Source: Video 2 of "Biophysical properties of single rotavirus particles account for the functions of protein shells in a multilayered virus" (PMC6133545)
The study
The authors use atomic force microscopy (AFM) in liquid to image, indent and repeatedly load individual rotavirus particles (simian strain SA11-C4111) with three, two or one protein shells. The triple-layered particle has VP4 spikes and an outer VP7 shell (about 3.5 nm thick), a middle VP6 shell (about 8 nm) and an inner VP2 shell around the RNA genome. Nominal heights without spikes are 76, 70 and 55 nm for three, two and one shells.

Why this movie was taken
Calcium ions bind between VP7 subunits. One triple-layered particle on graphite is scanned repeatedly at 50–60 pN per pixel, so imaging is also mechanical loading ("fatigue"), while the calcium buffer (TNC) is gradually replaced at 1 µl/min by EDTA buffer (TNE), which chelates calcium. Left: AFM topography; there is no fluorescent marker. White arrows mark the profile line. Right: height profile (nm) along that line; the thick black curve appears to be the current frame and grey curves earlier ones. 31 frames, about 80 min; 1 pixel = 3.1 nm; no printed clock or scale bar.

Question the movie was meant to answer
How do the particle's surface and height change, if at all, under repeated scanning while calcium is withdrawn?

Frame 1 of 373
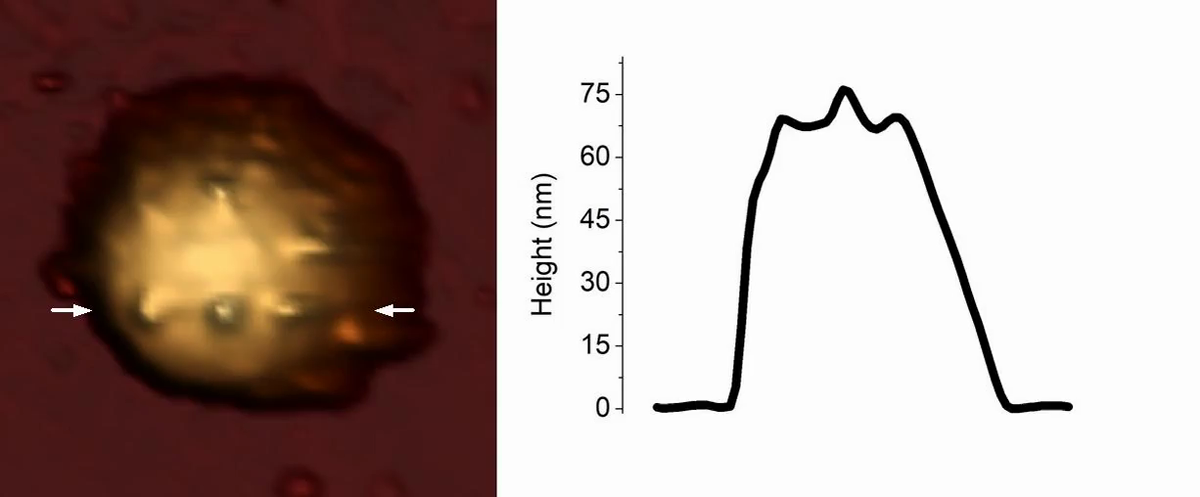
The particle is a complete, triple-layered rotavirus, still wearing its outer coat and spikes. VP2 encloses the double-stranded RNA genome, VP6 surrounds VP2, and VP7 forms the thin outer shell that clamps the VP4 spikes in place. Calcium ions bridge neighbouring VP7 subunits within each trimer, so the coat's cohesion depends on the surrounding calcium. From other work, this acts as a switch: calcium outside cells keeps the infectious coat together, while low calcium during entry lets VP7 trimers fall apart, freeing a double-layered particle that can transcribe its genome [PMC6258952]. The experiment imitates that loss with EDTA while the tip repeatedly loads the shell, so chelation and mechanical fatigue act together.

For now the coat appears intact. Several discrete projections, most likely VP4 spikes, stand on a continuous rounded surface. The profile crosses three of them: a central one at about 76 nm and two shoulders at about 69 nm, with shell at about 67 nm in the dips between. That shell reading does not mean VP7 is missing: the line runs off the particle's summit, so it should fall below the nominal 76 nm. The match between the spike tip and that value is therefore coincidental. The gently sloping flank probably reflects tip shape more than the capsid's own form.

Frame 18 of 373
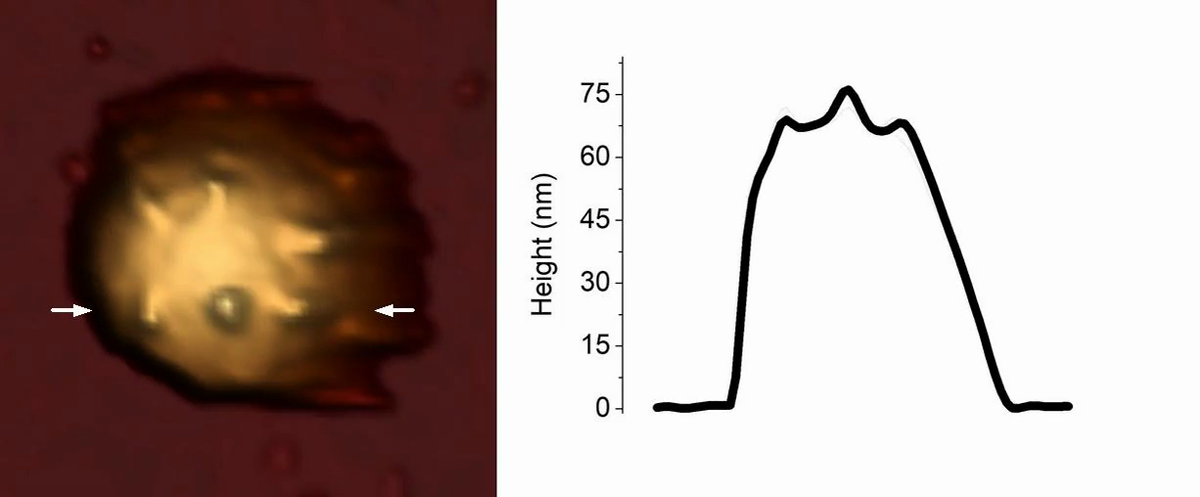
The triple-layered particle is holding together: its VP7 coat stays continuous and its spikes persist through five successive scans. Between the spikes the shell stays at about 67 nm. The central spike dips from 76 to about 72 nm, then recovers to 76, so the tip has not worn it away. VP4 spikes are slender and partly flexible, so they probably bend under the passing tip and spring back. A projection beside the summit briefly looks like two separate knobs and then merges again, which fits bending or uneven tracking better than loss of protein.

The coat's stability suggests that its calcium sites remain largely occupied. EDTA enters at only 1 µl/min and must first overcome the calcium already in the buffer, so free calcium has probably not yet fallen low enough to release VP7. Early loading alone has not visibly broken the coat.

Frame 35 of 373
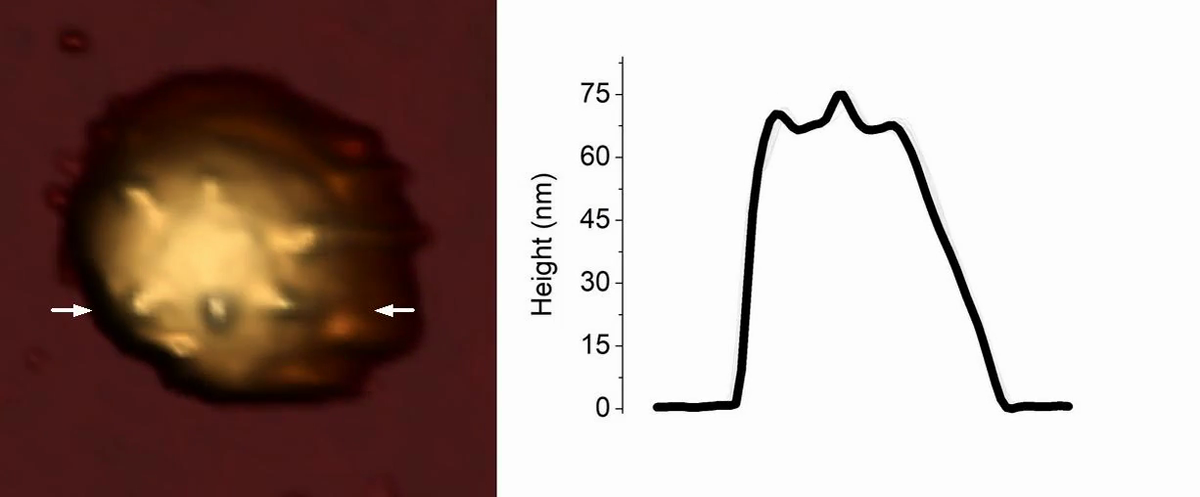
The triple-layered particle still holds its coat, and its VP4 spikes remain rooted in it. The same ring of projections surrounds the summit in every scan, each keeping its place among its neighbours while its outline bends or sharpens. That is what slender proteins anchored at their base by VP7 and VP6 should look like under a sideways-moving tip. The spike on the profile line varies between about 74 and 76 nm, with shell beside it steady near 67 nm, so no 3.5 nm layer has been lost along this line.

In the latest scan, a new low projection appears on the flank below this ring. It could be a spike now caught upright, a fragment resting on the capsid, or the first lifted piece of VP7; one scan cannot decide. The flank beside the neighbouring spike also reads steeper, probably from a small particle movement or altered tip contact. VP7's calcium sites probably remain mostly occupied.

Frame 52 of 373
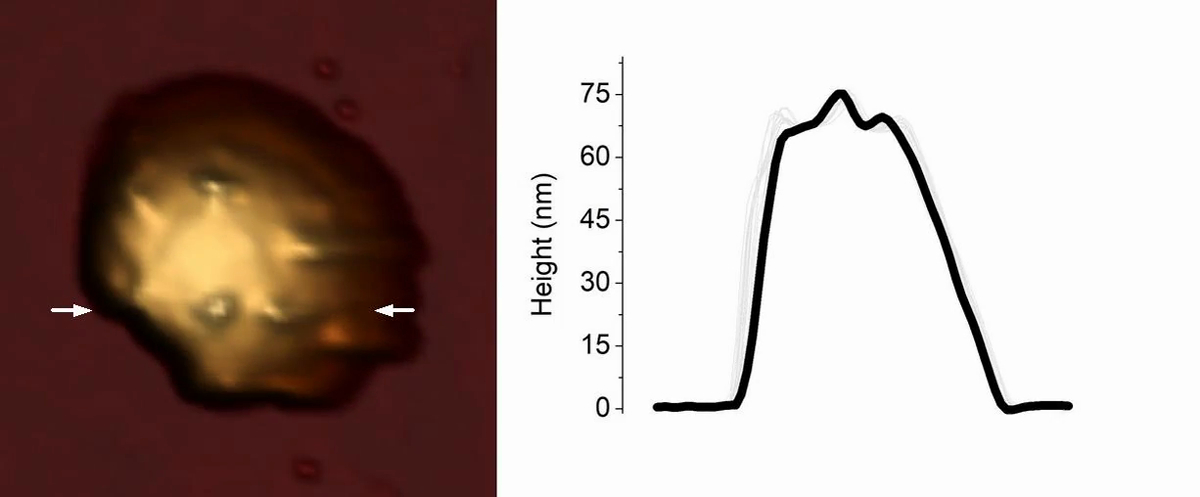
The particle may be losing its first outer proteins, at its edges, while the coat around the summit holds. The low projection I flagged on the flank returns in a later scan at the same place, so it was attached to the capsid. It then disappears, and the margin below it draws inward. Projections on the opposite upper flank fade at about the same time. In the latest scan, the neighbouring spike on the profile line has also gone, its shoulder falling from about 70–71 to 65 nm.

Individual VP4 spikes, or small pieces of VP7 carrying them, could be detaching where the tip pushes hardest sideways, with falling calcium perhaps loosening their VP7 grip. But this shoulder dipped and recovered once before, and a changed tip or slight particle tilt could also reshape the outline, so later scans must confirm the loss.

The central spike still reaches about 75 nm, with shell beside it near 67 nm. Wholesale VP7 release has therefore not begun there.

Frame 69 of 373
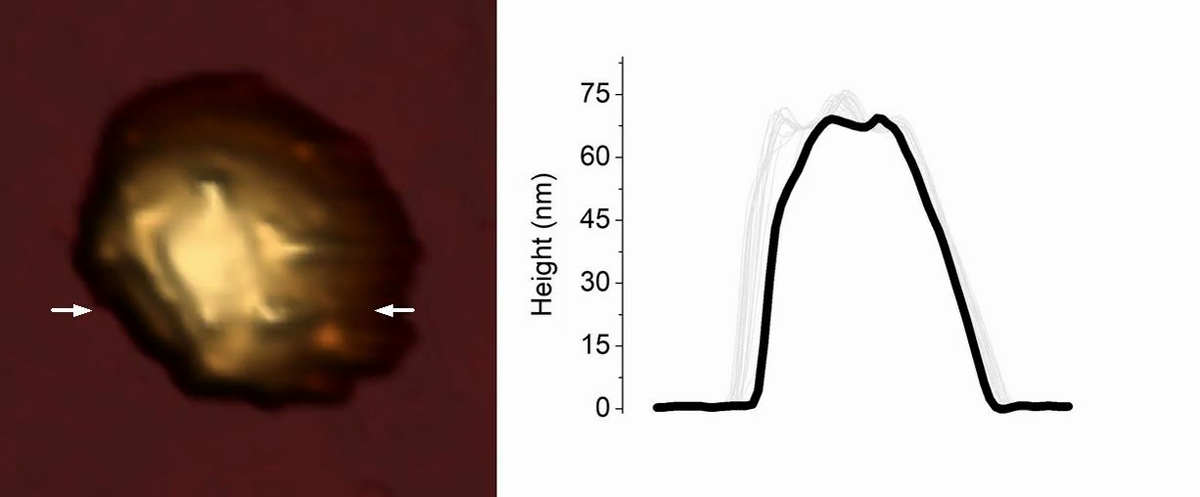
The particle is now losing protein from one flank, starting at the weakened edge, and the loss looks deeper than the outer coat alone. The VP4 spike that formed the profile's shoulder returns only weakly, to about 66 nm, then the shoulder falls to about 61 and finally to about 50 nm, where it stays for two scans. That persistence makes real loss likelier than bending. A low foot, about 10 nm high, appears at the flank's base for one scan and could be detached protein.

On the outer flank the surface drops by about 10–15 nm in a single scan. VP7 is only 3.5 nm thick, whereas VP7 and VP6 together make about 11.5 nm. The steep slope, the lost spike and any tilt exaggerate the drop, so VP4 with a patch of VP7 remains possible, but VP6 may have come away with them.

In the latest scan the central spike has fallen from about 74 to 69 nm, below its earlier dips. Shell beside it stays near 67 nm, so VP7 probably persists there. Failure is local, suggesting that lateral tip force removes proteins whose calcium-dependent contacts may be weakening.

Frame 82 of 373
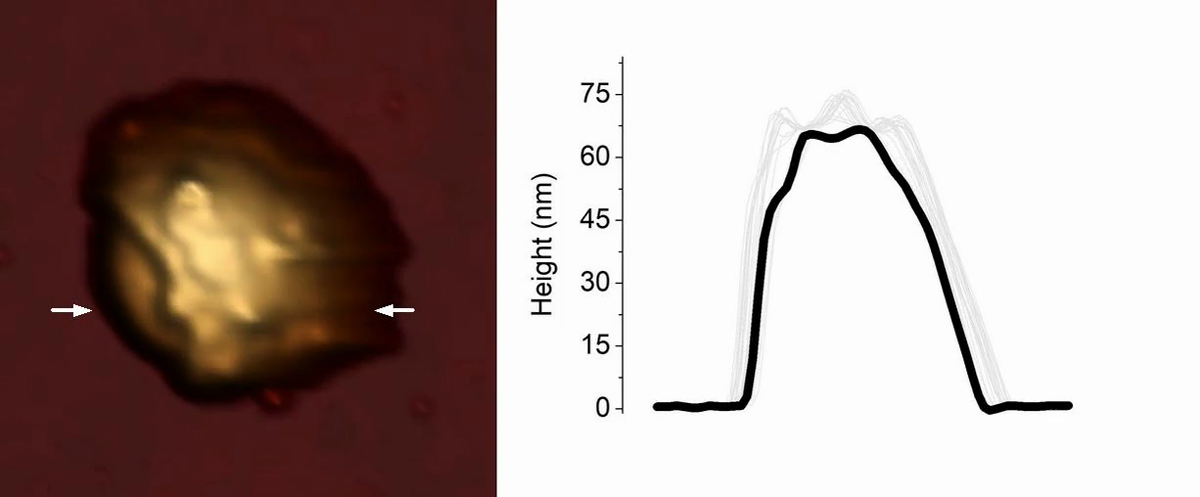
The particle is still losing outer protein, and the damage now reaches the top of the profile. Along the line, the central VP4 spike does not recover: it briefly reads about 70 nm, then the top settles at 65–67 nm. The dip between its peaks, steady near 67 nm until now, falls to about 64.5 nm and stays there in the latest scans. That is the first lasting drop in what I took for VP7-covered shell, though at 2–3 nm it could also be patchy loss, slight tilt, or a tip no longer held up by neighbouring spikes.

On the weakened flank, a smooth terrace at about 47–54 nm now ends at a sharp curved edge below the summit. The step up to the cap is about 10–12 nm, several times VP7's thickness but close to VP7 and VP6 together, so the terrace is probably bare VP2 rather than VP6. In a companion movie, a double-layered particle scanned in calcium buffer loses VP6 in the same way, leaving a smooth floor beside a sharp edge. The opposite upper shoulder also slumps, although the lower flank there has mostly just shifted with the particle.

Small specks come and go on the graphite nearby, possibly released protein. Surviving projections elsewhere argue for piecemeal failure: chelation probably weakens VP7 contacts, and the tip pulls pieces away.

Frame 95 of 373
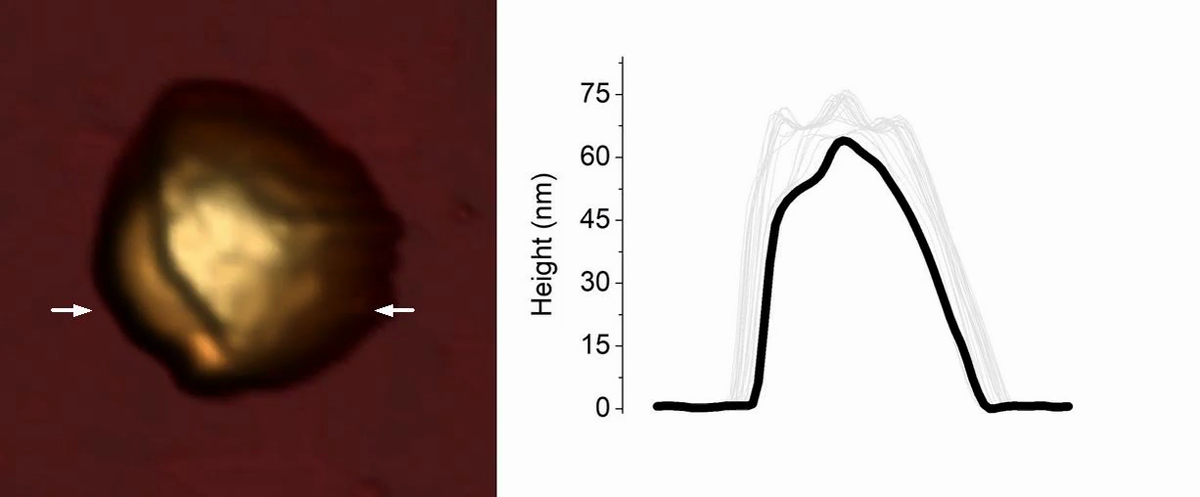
The particle is stripping further in two ways: the terrace eats inward from the weakened flank, and the spiky crown gives way to a smoother cap. The terrace at about 48–55 nm widens along the profile, and its ragged border with the cap straightens into a clean edge. Its floor does not sink as it spreads, as expected if each advance removes protein down to the same inner shell. The double-peaked top narrows to one peak near 64 nm, where the central spike once reached 76. The knobs and ridges around the summit fade one after another, and the bulge on the upper flank draws in, as expected if VP4 leaves with the VP7 that anchors it. Small specks on the graphite, mostly different in each scan, could be released pieces.

At the peak, 64 nm is about 3 nm below the former shell level, close to one VP7 layer. The step from terrace to cap has meanwhile shrunk from 10–12 to about 7 nm, close to the 8 nm of VP6 alone. Together these readings suggest that the cap is losing VP7 while the terrace marks where VP6 has gone too. Slope and slight movement still blur both values. A mound at the edge's lower end may be surviving protein, so stripping looks incomplete.

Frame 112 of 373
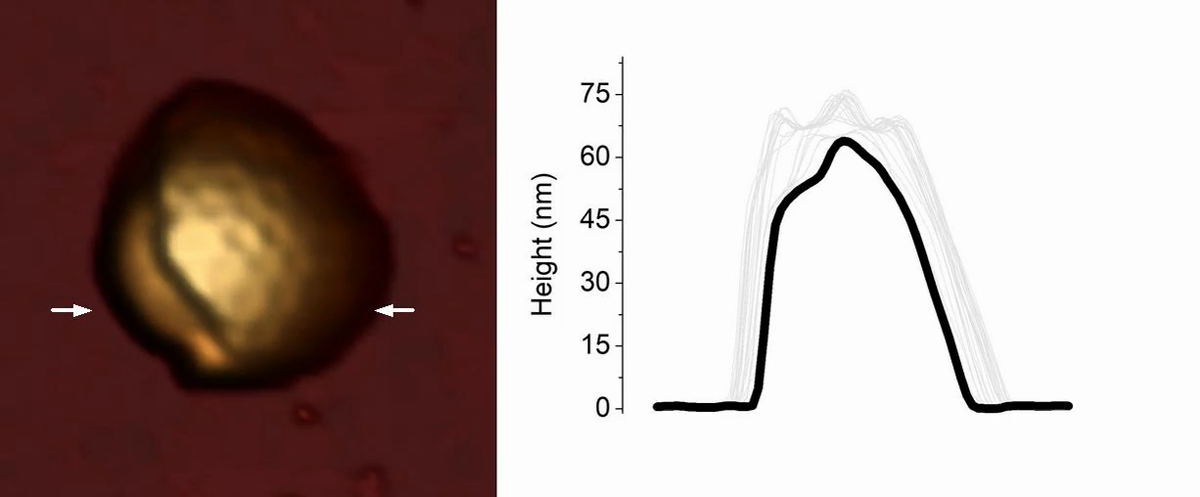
The particle has probably finished shedding most of its outer coat, and the cap now facing the tip is most likely VP6. The last ragged material on the flank opposite the terrace clears within a few scans, and the profile's foot there moves inward. A sharp streak beside a dent on the summit lasts one scan, probably loose protein dragged by the tip. The cap then resolves into small pits and knobs, several of which recur in the last two scans. VP6 trimers around their channels would look like this, but VP7 trimers sit in register on VP6 in the same arrangement [PMC10458742], so texture alone cannot tell the two shells apart.

Height is the better evidence. The peak holds near 64 nm, about 3 nm below the earlier VP7-covered level, so loss at the cap has stopped at roughly one VP7 thickness. The terrace and its sharp edge also stop changing, with a step of about 7 nm, close to VP6's 8 nm. The smooth terrace therefore probably exposes VP2, and VP6 now makes the edge.

This pause is not proof of a tough VP6 shell. Elsewhere, scanning strips VP6 readily from double-layered or partly uncoated particles [PMC10458742], so the cap may simply be holding for a few scans. The mound may be displaced or surviving protein.

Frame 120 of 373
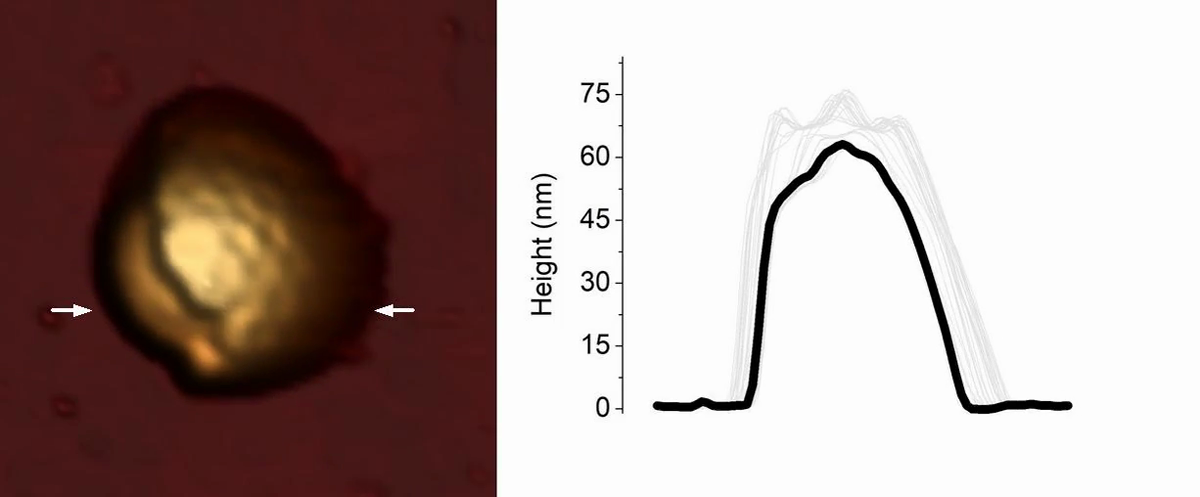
The particle holds its new height, but its exposed edge is changing again. Over two further scans the peak reads about 62.5 and then 63 nm, too close to the earlier 64 nm to count as another layer lost, and both feet of the latest profile shift the same way, pointing to slight movement rather than shrinkage. Pits and knobs stand out on the slope opposite the terrace, as expected if VP6 trimers and the channels between them face the tip. A sharper tip or patchy VP7 remnants could look similar, and I cannot trace a regular lattice.

The terrace and mound persist, but the border's lower end, straight for several scans, now curves: a notch separates the cap from the knobs beside the mound. The step there softens along the profile, so the tip is probably removing or rearranging VP6 at the edge. Specks at the margin and on the graphite could be released protein. Without the calcium-dependent coat, VP6 and VP2 probably carry most of the load, and the edge of the VP6 shell is the likeliest place for the next failure.

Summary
A triple-layered rotavirus holds its VP4 spikes in a thin VP7 coat, whose subunits are bridged by calcium; beneath lie VP6 and VP2. The file shows one series three times; frames 1–124 contain 29 distinguishable scans. Times are approximate, spreading about 80 min evenly over them.

For about 25 min (frames 1–35), the coat tolerated scanning. Spikes wobbled but recovered, and the profile stayed near 76 nm at the central spike and 67 nm between spikes. Around 35–45 min (frames 52–69), projections disappeared, one flank collapsed to about 50 nm, and the central spike was lost. By about 63 min (frame 95), the spiky crown had become a smoother cap peaking near 64 nm beside a sharp-edged terrace. To about 80 min (frame 120), the height held near 63 nm while fine pits and knobs appeared and the edge began to change again.

The likeliest account is piecemeal loss of VP4 and VP7, leaving a VP6-covered cap, with VP6 also torn away on one flank to expose VP2. Calcium withdrawal probably weakened VP7 contacts, and the tip helped remove the protein.

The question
Largely yes. The surface and height clearly change. Frames 1 and 35 show an intact, spiked particle. Frame 69 shows lasting local loss, frame 95 a stripped cap, and frame 120 a plateau. The profile maximum falls from 76 to about 63 nm, but most of that is spike loss; shell beside the central spike at 67 nm gives way to a cap peaking at 63–64 nm, about one VP7 thickness. That supports uncoating of the cap to VP6.

Companion movies help separate chelation from fatigue. In calcium buffer, a triple-layered particle scanned harder (100–200 pN) lost its spikes, yet stayed at 65–67 nm for the rest of its 82 min without a terrace; another stayed near 60–64 nm for most of 180 min. Spike loss therefore needs no calcium withdrawal, whereas the later drop and terrace appear only here. These are single particles with different tips and forces. The authors' later review reads such assays as VP7 disassembly on calcium depletion [PMC10458742].

The profile misses the summit, so 63 nm cannot be compared directly with the nominal 70 nm, and protein identity is inferred from thickness.

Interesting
1. Loss began on one flank and spread. VP7 may fail cooperatively, a first gap weakening its neighbours; other work describes patches of VP7 on partly uncoated particles [PMC10458742]. Moderately sure of the pattern, less of the cause, because the tip pushes asymmetrically. Rotate the scan direction, or add EDTA without scanning and image later.

2. The terrace reached its final depth almost at once, then widened without sinking. Its step to the cap was 10–12 nm at first, about VP7 plus VP6, and about 7 nm once the cap had dropped, about VP6 alone. VP6 was probably torn out with VP7 on that flank before the rest of the cap lost VP7. A companion double-layered particle, scanned in calcium at 60–70 pN, developed the same smooth floor and sharp edge, so scanning alone can strip exposed VP6. Moderate confidence, since slope exaggerates height. Take profiles through the particle's centre, and check treated particles by cryo-electron microscopy.

3. Spikes dipped and recovered before disappearing, and the central spike was lost before the shell beside it dropped. VP4 may bend reversibly, then escape once its VP7 collar loosens, although the calcium movie shows that force alone can remove spikes. Moderately sure of the order, on one spike. Use stepped calcium levels at one fixed force, and a VP7 cross-linked or antibody-stabilised coat.

